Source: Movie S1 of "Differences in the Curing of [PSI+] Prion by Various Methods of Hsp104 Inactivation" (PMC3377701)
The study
The authors inactivate Hsp104 in budding yeast (Saccharomyces cerevisiae) in several ways and use live imaging of GFP-tagged Sup35, the protein that forms the [PSI+] prion, to follow what happens to the prion.

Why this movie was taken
It looks at Sup35-GFP in a mother cell and its daughter while Hsp104 is inhibited. Strain 1074 carries Sup35-GFP (called NGMC) at the genomic SUP35 locus. It was grown for 6-7 generations in galactose medium to overexpress Hsp104-2KT, a dominant negative Hsp104. The single grey channel is GFP fluorescence: aggregated Sup35 appears as bright foci, soluble Sup35 as diffuse signal. Confocal microscope (Zeiss LSM780). The daughter was imaged first, photobleached for 5 s, then imaged every second for 2 min. The file has 128 frames, one panel, with no printed clock, labels or scale bar; which frames precede the bleach is not stated. The cells are not labelled; the daughter is presumably the smaller cell of the pair.

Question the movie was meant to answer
How are Sup35-GFP foci distributed between mother and daughter over these two minutes, and does this change?

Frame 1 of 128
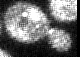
This budding yeast mother and her attached daughter carry the [PSI+] prion, a self-propagating amyloid form of the translation termination factor Sup35. Fibres grow by converting soluble Sup35, and Hsp104, a hexameric disaggregase working with Hsp70 and Hsp40, normally severs them into new seeds small enough to pass through the bud neck. Here, 6-7 generations of dominant negative Hsp104-2KT should have blocked severing, so fibres would be expected to become fewer and larger as division dilutes the seeds. Bleaching the daughter lets any fluorescent Sup35 arriving from the mother stand out.

At this moment both cells contain aggregated and soluble Sup35-GFP. The larger cell, presumably the mother, holds a compact, intense focus and a smaller one, plus broad bright patches that could be aggregate clusters or simply cytoplasm crowded around organelles; the dimmer interior is probably vacuole or nucleus, which soluble Sup35 does not fill. The daughter has diffuse signal, weaker clumps and one bright focus on her side of the neck. That focus may be in transit, held there, or merely lying nearby; one frame cannot say. The daughter is clearly fluorescent, though whether this frame precedes the bleach is uncertain.

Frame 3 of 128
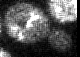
The bleach falls between frames 2 and 3, so frame 1 was pre-bleach. The daughter loses most of her diffuse and focal signal at once, far too fast for degradation or export: her Sup35 is presumably still there with its GFP destroyed. Just before, her bright focus lay slightly deeper inside the bud, so it was probably not anchored at the neck. A faint spot near that place now may be its incompletely bleached remnant or a dim arrival.

The mother's diffuse signal falls too, by more than a quarter, while her brightest patches persist. Soluble Sup35 can diffuse through an open neck within seconds, so mother molecules probably entered the daughter and were bleached during the 5 s pulse, while bulky aggregates exchanged less. Stray laser light explains little of this, since the separate neighbouring cell loses only a few percent. The mother's patches have changed shape and her round focus is no longer distinct, consistent with aggregates moving within or out of the optical section.

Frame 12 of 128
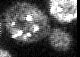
Soluble Sup35-GFP is refilling the daughter from the mother, so their cytoplasms are still joined through an open neck. About half of the recovery comes within one to two seconds of the first post-bleach frame and most of it within three, after which her diffuse signal levels off near the mother's own diffuse level. Over the same three seconds the mother's diffuse signal falls by a further tenth or so and then holds, while the unconnected neighbour shows no matching step. That coupled loss and gain points to exchange rather than recovery of GFP from a reversible dark state; new synthesis and GFP maturation would take minutes.

No bright focus appears in the daughter, and the faint spot seen just after the bleach is gone within about two seconds. Nine seconds is too short to call this retention.

The mother's aggregates are very mobile: her broad patches separate, regroup and now appear as about five compact foci. This makes them aggregate clusters rather than crowded cytoplasm. The rising count probably reflects clusters loosening and foci drifting into the optical section, not severing, which Hsp104-2KT should block. Free movement inside the mother argues against fixed anchoring there.

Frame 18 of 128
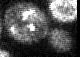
The mother's Sup35 aggregates keep moving about her cytoplasm without any appearing in the daughter. Over these six seconds a group of foci along the mother's periphery, on the side away from the neighbouring cell, stays together for about four seconds, then disperses or leaves the optical section. She now shows about three bright bodies, one of them broad and probably several foci overlapping. Foci shift so far between one-second frames that individuals cannot be followed reliably. This fall from about five supports the earlier view that the count reflects clustering and movement in depth: severing would not reverse within seconds.

The daughter's diffuse Sup35-GFP stays roughly level, so exchange of the soluble pool is probably near balance. About 15 s after the bleach, soluble protein has entered her but no bright focus has. The mother's foci rarely come near the neck, so this could be chance, slow diffusion of large aggregates or a barrier at the neck; these frames cannot separate them.

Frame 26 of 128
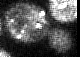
The mother's Sup35 aggregates gather and scatter again, and some end up nearer the daughter without any visibly entering her. Two bodies crowd into one mass on the mother's side nearest the neighbouring cell. A second later that mass resolves into about five lobes, and after another second foci are spread through much of her cytoplasm. Such rapid reversal suggests separate particles brought together by chance or weak contact rather than fused. Thermal motion in crowded cytoplasm could produce it, though directed transport is not excluded.

By the end, two bright foci lie in the bud-facing half, one of them perhaps a quarter of the mother's width from the neck, so remoteness alone is becoming a weaker explanation for the daughter's lack of foci. Even so, this approach is brief and does not test passage through the neck. The daughter's soluble Sup35-GFP remains diffuse and roughly steady about 23 s after the bleach, supporting near-balanced exchange.

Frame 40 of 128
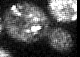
The mother's Sup35 aggregates roam through most of her cytoplasm, and one comes closer to the daughter than in the frames described so far, yet none is seen inside the daughter. The foci line up across the middle of the mother, crowd toward the side facing the neighbouring cell, then scatter. About two seconds before the current frame, a compact focus lies at the mother's very edge, close to the neck region but still on her side. It is no longer there now, so it probably drifted back or left the optical section; an out-of-plane crossing cannot be excluded.

A large body now lies in the bud-facing half while others sit at the opposite pole, which fits wandering in both directions better than steady transport toward the bud. The daughter's diffuse Sup35-GFP stays about level 37 s after the bleach. Repeated approaches without a visible crossing make size-limited passage at the neck more plausible, but a narrow neck is also a small target for randomly moving particles.

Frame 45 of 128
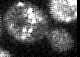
The mother's Sup35 aggregates reach the bud-facing side twice within about three seconds, but neither visit puts a visible focus in the daughter. An intense focus lies near the mother's edge by the neck about four seconds before the current frame. A focus there a second later sits farther inward, and a bright one is back near the neck region a second after that. The nearest body then lies deeper in the mother, and now the brightest foci are well away from the neck. Whether these are one particle is uncertain, but such brief visits argue against stable capture at the neck and fit wandering that ends in turning back.

Several foci now line the border of the mother's dim interior, so a vacuole or nucleus probably confines them to the surrounding cytoplasm and limits their routes to the bud. The daughter's soluble Sup35-GFP stays diffuse and level about 42 s after the bleach. These added near approaches modestly favour size-limited passage, though out-of-plane crossings remain possible.

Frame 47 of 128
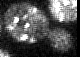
The mother's Sup35 aggregates disperse again, mostly into the half of her cytoplasm away from the daughter. The elongated mass on her bud-facing side is gone within one second, and by the next she holds about six foci at new positions, with none near the neck. This supports loose, chance grouping over a fused aggregate.

If she is a typical 5 µm or so across, these rearrangements imply shifts of around 1 µm per second. That is fast for large bodies in crowded cytoplasm, so many foci are probably small fibre assemblies blurred to the resolution limit, or different particles entering the optical section.

Two bright foci now sit at opposite margins of her dim interior, while its core stays dark. Foci can come right up to this region without entering it, which still fits exclusion by a vacuole or nucleus. The daughter's soluble Sup35-GFP is unchanged 44 s after the bleach, and her faint unevenness is no stronger than frame-to-frame flicker.

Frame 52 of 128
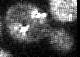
The mother's Sup35 aggregates pass from scattered to tightly grouped within about a second, and still none is seen in the daughter. For about three seconds, separate foci spread mainly along her cortex away from the bud. They then gather into two masses on opposite sides of the cell, now a lobed chain facing the neighbouring cell and a branched body deeper inside. The lobes suggest crowded foci rather than one fused amyloid, although movement during the scan could distort these outlines.

A central focus stays near one place for about two seconds, so some aggregates may pause, perhaps against an organelle. The branched mass now abuts the dim interior without filling it, again consistent with a vacuole or nucleus that excludes foci.

One compact focus lies roughly a quarter of the mother's width from the neck two seconds before the current frame, then is gone from there. The daughter's soluble Sup35-GFP remains level 49 s after the bleach, so this adds another near approach without a visible crossing.

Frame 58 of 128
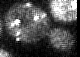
The mother's Sup35 aggregates break out of their two masses within a second and spend the next five seconds mostly around the rim of her cytoplasm, with none seen in the daughter. The quick break-up again fits loose crowding rather than fusion.

Individual foci still jump between frames, but some regions stay occupied. Bright aggregates remain on the side facing the neighbouring cell throughout, and at least one stays along the opposite flank. Mixing across the mother may therefore be less free than I implied, probably because a vacuole or nucleus keeps foci in the surrounding cytoplasm. Replacement of one focus by another could look the same.

Three seconds before the current frame, a small focus lies roughly a fifth of the mother's width from the neck, then is absent a second later. Even this smaller body gives no visible crossing. The daughter's soluble Sup35-GFP stays level 55 s after the bleach, so size-limited passage remains plausible, but chance and out-of-plane crossings are not excluded.

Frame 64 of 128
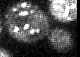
A Sup35 aggregate shows beside the neck in two successive frames, yet no focus appears in the daughter. A small focus sits on the mother's bud-facing side three seconds before the current frame, and a second later one lies at her very edge, about a sixth of her width from the neck. Then it is gone. If this is one particle, it stays near the neck for a second or so, which could be brief corralling at the cortex or ordinary wandering; it gives no sign of stable capture.

The mother's other aggregates condense into about four masses, then resolve within two seconds into about eight foci, again too fast and reversible for severing. These now surround her dim interior, consistent with exclusion by an organelle, while the side facing the neighbouring cell has emptied. Occupation of that side is therefore not unbroken.

The daughter's soluble Sup35-GFP stays diffuse and level about 61 s after the bleach. Size-limited passage gains slight support, though out-of-plane movement remains untested.

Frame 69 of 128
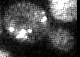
The mother's Sup35 aggregates keep moving in and out of the optical section, with none visible in the daughter. Two seconds after eight foci were visible, only one intense body and several dim foci remain, and three seconds later a large lobed mass and three foci are bright again. Neither loss nor regrowth of amyloid is plausible that fast. The same mobility bears on the out-of-plane caveat: a focus inside the daughter should probably also drift through this plane within a minute, so repeated absence makes a lasting hidden arrival less likely.

A small focus lies about a sixth of the mother's width from the neck three seconds before the current frame, then is absent a second later.

The daughter's soluble Sup35-GFP stays near level 66 s after the bleach. Her pre-bleach aggregates are presumably still there but dark; if so, their failure to brighten suggests they incorporate little of the incoming soluble Sup35 on this timescale.

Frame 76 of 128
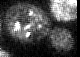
The mother's Sup35 aggregates regroup again, but their movement is slow enough for about two seconds to suggest that neighbouring foci sometimes travel together. From scattered foci they join into a chain across the cell, then into a column that keeps its place for about a second before separating into distinct bodies. Over the last second several foci appear to shift bud-ward together by roughly a tenth of the mother's width, while the cells themselves stay put. Matching foci is tentative, but shared motion would point to aggregates riding on a moving organelle or cytoplasmic flow, as well as wandering independently.

No focus is seen in the daughter, and none of the clear foci comes closer to the neck than about a quarter of the mother's width, so this interval tests passage only weakly. The daughter's soluble Sup35-GFP stays level about 73 s after the bleach. The brighter neighbouring cell shows a focus at its edge for about three seconds before it disappears there, so aggregates can linger briefly at a cortex with no neck nearby.

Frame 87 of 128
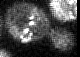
The mother's Sup35 aggregates briefly line up and come apart again, and one reaches the mouth of the neck without any focus appearing in the daughter. From about seven scattered foci, fewer remain in the section two seconds later. Several then form a nearly straight bar about 40% of the mother's width, beside her dim interior. Within two seconds the bar is replaced by separate bodies, so it was probably a row of foci squeezed along an organelle, not one rigid fibre bundle. A curved cluster now sits against her cortex, and the dim region has stayed largely free of foci, supporting exclusion there.

Three seconds before the current frame, an intense compact focus lies at the mother's edge beside the neck, under a tenth of her width from it, the closest approach so far. A second later a focus lies about a ninth of her width away, on the other side of the neck opening; it is now gone. If this is one particle it moved past the opening rather than through it, but the frames cannot rule out two. This scattering gives no support to sustained bud-ward flow, which I suggested earlier. The daughter's soluble Sup35-GFP stays level about 84 s after the bleach, leaving size-limited passage plausible but unproven.

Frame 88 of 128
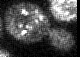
The mother's Sup35 aggregates scatter again within one second: the curved cluster against her cortex breaks up, and about seven separate foci now spread through her cytoplasm. That cluster was therefore a brief crowding of particles, not a fused ring of amyloid or a cortical deposit. Severing by Hsp104 is not needed to explain the higher count, because foci that were stacked together or out of the section can simply become resolved.

The foci now flank her dim interior on at least three sides without filling it, which again fits a vacuole or nucleus that they must move around. Some appear on the side away from the former cluster, where none was a second ago, so they probably include particles entering from another depth.

None of the foci is closer to the neck than about a third of the mother's width, so this second does not test passage. The daughter's soluble Sup35-GFP stays level, without a focus, about 85 s after the bleach.

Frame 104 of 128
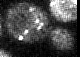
A fluorescent Sup35 aggregate is now moving about inside the daughter, the first clear focus there since the bleach. About 87 s after the bleach an intense focus lies at the mother's edge, roughly a seventh of her width from the neck; a second later it is gone from there and a compact focus lies deep in the daughter. A focus then shows in most of the following frames: deep in the daughter at first, at her far side about 92 s after the bleach, then alternating between her interior and her neck-facing side, where it is intense one second ago. It is absent now, as it was for single frames about 94 s and 99 s after the bleach, so it probably keeps drifting through the optical section. One fast-moving particle, or two seen alternately, would fit.

Arrival from the mother is the simplest source, since a bleached aggregate should relight only gradually as it adds soluble Sup35. The crossing itself is not seen, whether the focus at the mother's edge is the one that entered is a guess, and an incompletely bleached aggregate entering the section remains possible. My leaning toward size-limited passage now looks too strong: at least some aggregates probably fit through the neck, though entry appears rare.

The mother's aggregates briefly form an arc around her dim interior, then separate again, and the daughter's soluble Sup35-GFP stays roughly level.

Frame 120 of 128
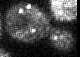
The daughter now holds at least two mobile Sup35 aggregates, and an aggregate is seen at the neck itself for the first time since the bleach. A focus reappears in her interior about 103 s after the bleach and shows in most of the following frames at different depths and sides; most are dimmer than the mother's brightest. Such quick disappearance and return fits drifting through the optical section.

About 109 s after the bleach one focus lies inside the daughter while another sits at the mother's edge by the neck, so these are separate particles. A second later a focus lies on the daughter's rim of the neck, still with one deeper inside her, and a second after that one lies in the neck between the cells. This run of positions on both sides of the neck is the best evidence here for an aggregate passing through. It does not move steadily one way, and its identity between frames is assumed. Two seconds later the daughter shows two foci on opposite sides of her body, and three seconds after that two again, as expected if a second particle had entered.

Foci recur after nearly 90 s without any, which favours arrival from the mother over leftover fluorescence, and their sudden appearance at full brightness fits poorly with gradual relabelling of bleached aggregates. The neck therefore probably admits some aggregates even with severing presumably inhibited, while the mother still holds the brightest ones.

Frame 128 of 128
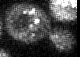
The daughter keeps at least two mobile Sup35 aggregates to the end. One second after the previous frame she shows a neck-facing focus and bright spots on her far side, and four seconds after that two distinct foci lie together inside her.

About 120 s after the bleach, a compact focus again sits in the neck region itself while another lies deeper in the daughter. A second later a weaker focus is there, slightly to the daughter's side, and a second after that one of her two foci lies farther in on that side. This order suggests entry, but the particle cannot be followed with certainty, and one of her own foci visiting the neck would look much the same. Like the run of neck positions about ten seconds earlier, it shows that an aggregate of visible size can lie within the opening. By the end her foci are indistinct again, probably through movement in depth.

The mother's foci gather into a branched chain and separate within a second, and she still holds the brightest ones. Over two minutes, soluble Sup35 equilibrates within seconds, whereas visible aggregates probably enter the daughter late and in small numbers. Hsp104-2KT evidently does not prevent all passage, if these foci came from the mother.

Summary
[PSI+] persists when Sup35 amyloid recruits soluble Sup35 and Hsp104 severs the fibres into transmissible seeds; here Hsp104-2KT should block severing, so that seeds are lost by dilution as cells divide (PMC5778180). Before the bleach, mother and daughter both hold aggregated and soluble Sup35-GFP. The bleach, between frames 2 and 3, darkens most of the daughter's protein and takes more than a quarter of the mother's diffuse signal, but only a few percent of the unconnected neighbour's. The daughter's diffuse signal recovers within about three seconds while the mother's falls further, so soluble Sup35 exchanges through an open neck. Afterwards diffuse signal drifts down slowly in mother, daughter and neighbour alike, probably from imaging.

The mother's aggregates keep moving, grouping and separating within a second or two, and drifting through the optical section. They avoid a dim interior that is probably vacuole or nucleus, and stay mostly in two regions of cytoplasm, one facing the neighbouring cell and one on the opposite flank, so they seldom reach the neck. Apart from a faint spot just after the bleach, the daughter shows no clear focus for almost 90 s. One appears at about 88 s and she then shows foci in roughly seven frames out of ten, with two at once from about 113 s. Foci lie at or in the neck at about 109–111 s and 120–121 s. The mother keeps the brightest aggregates.

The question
Partly answered. The mother holds most of the visible foci and the brightest ones throughout. The daughter has foci before the bleach (frame 1), only diffuse Sup35-GFP in frames such as 12, 26, 58 and 87, and then one or more mobile foci in most frames from 91 onward, with two well apart in frames 116 and 125. Her fluorescent foci therefore increase late, most simply by transfer from the mother. The best transit candidates are frames 112–114, where a focus is seen on the mother's side of the neck, on the daughter's rim and then between them, and frames 123–125, where a neck focus is followed by one farther inside the daughter. Particle identity between frames is not certain in either. One optical plane, the daughter's dark bleached aggregates and the lack of a Hsp104-active control prevent measuring true distribution, transfer rate or the effect of inhibition.

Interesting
1. The mother's aggregates cluster and separate within about a second (frames 45–52, 87–88). They are probably separate particles meeting by chance or weak contact. Moderately sure, because movement in depth and during scanning contributes. Fast volumetric imaging with particle tracking would test this.

2. The daughter's pre-bleach aggregates did not visibly relight during nearly 90 s in renewed soluble Sup35-GFP, and her late foci appeared suddenly rather than brightening in place. Fibre ends may be few, or growth slow. Moderate confidence, since a relabelled aggregate could also drift into the plane. Photoconvertible Sup35 would separate the mother's aggregates from the daughter's, and bleaching one focus in an unbudded cell would measure incorporation.

3. Soluble Sup35 crosses within seconds, but foci appear late. The neck need not block them: the mother's bud-facing cytoplasm holds foci in only about 5–9% of frames, against about 30% in the regions they favour, so few particles come near the opening, and those seen in or beside it late in the movie suggest that it can admit them. A size limit could still slow larger ones. Under guanidine, seeds were shared roughly in proportion to cell volume, as expected of passive transfer (PMC2650407). Unsure, from one cell pair. Tracking inert particles of known sizes, and comparing many pairs with active or inhibited Hsp104, would distinguish these.

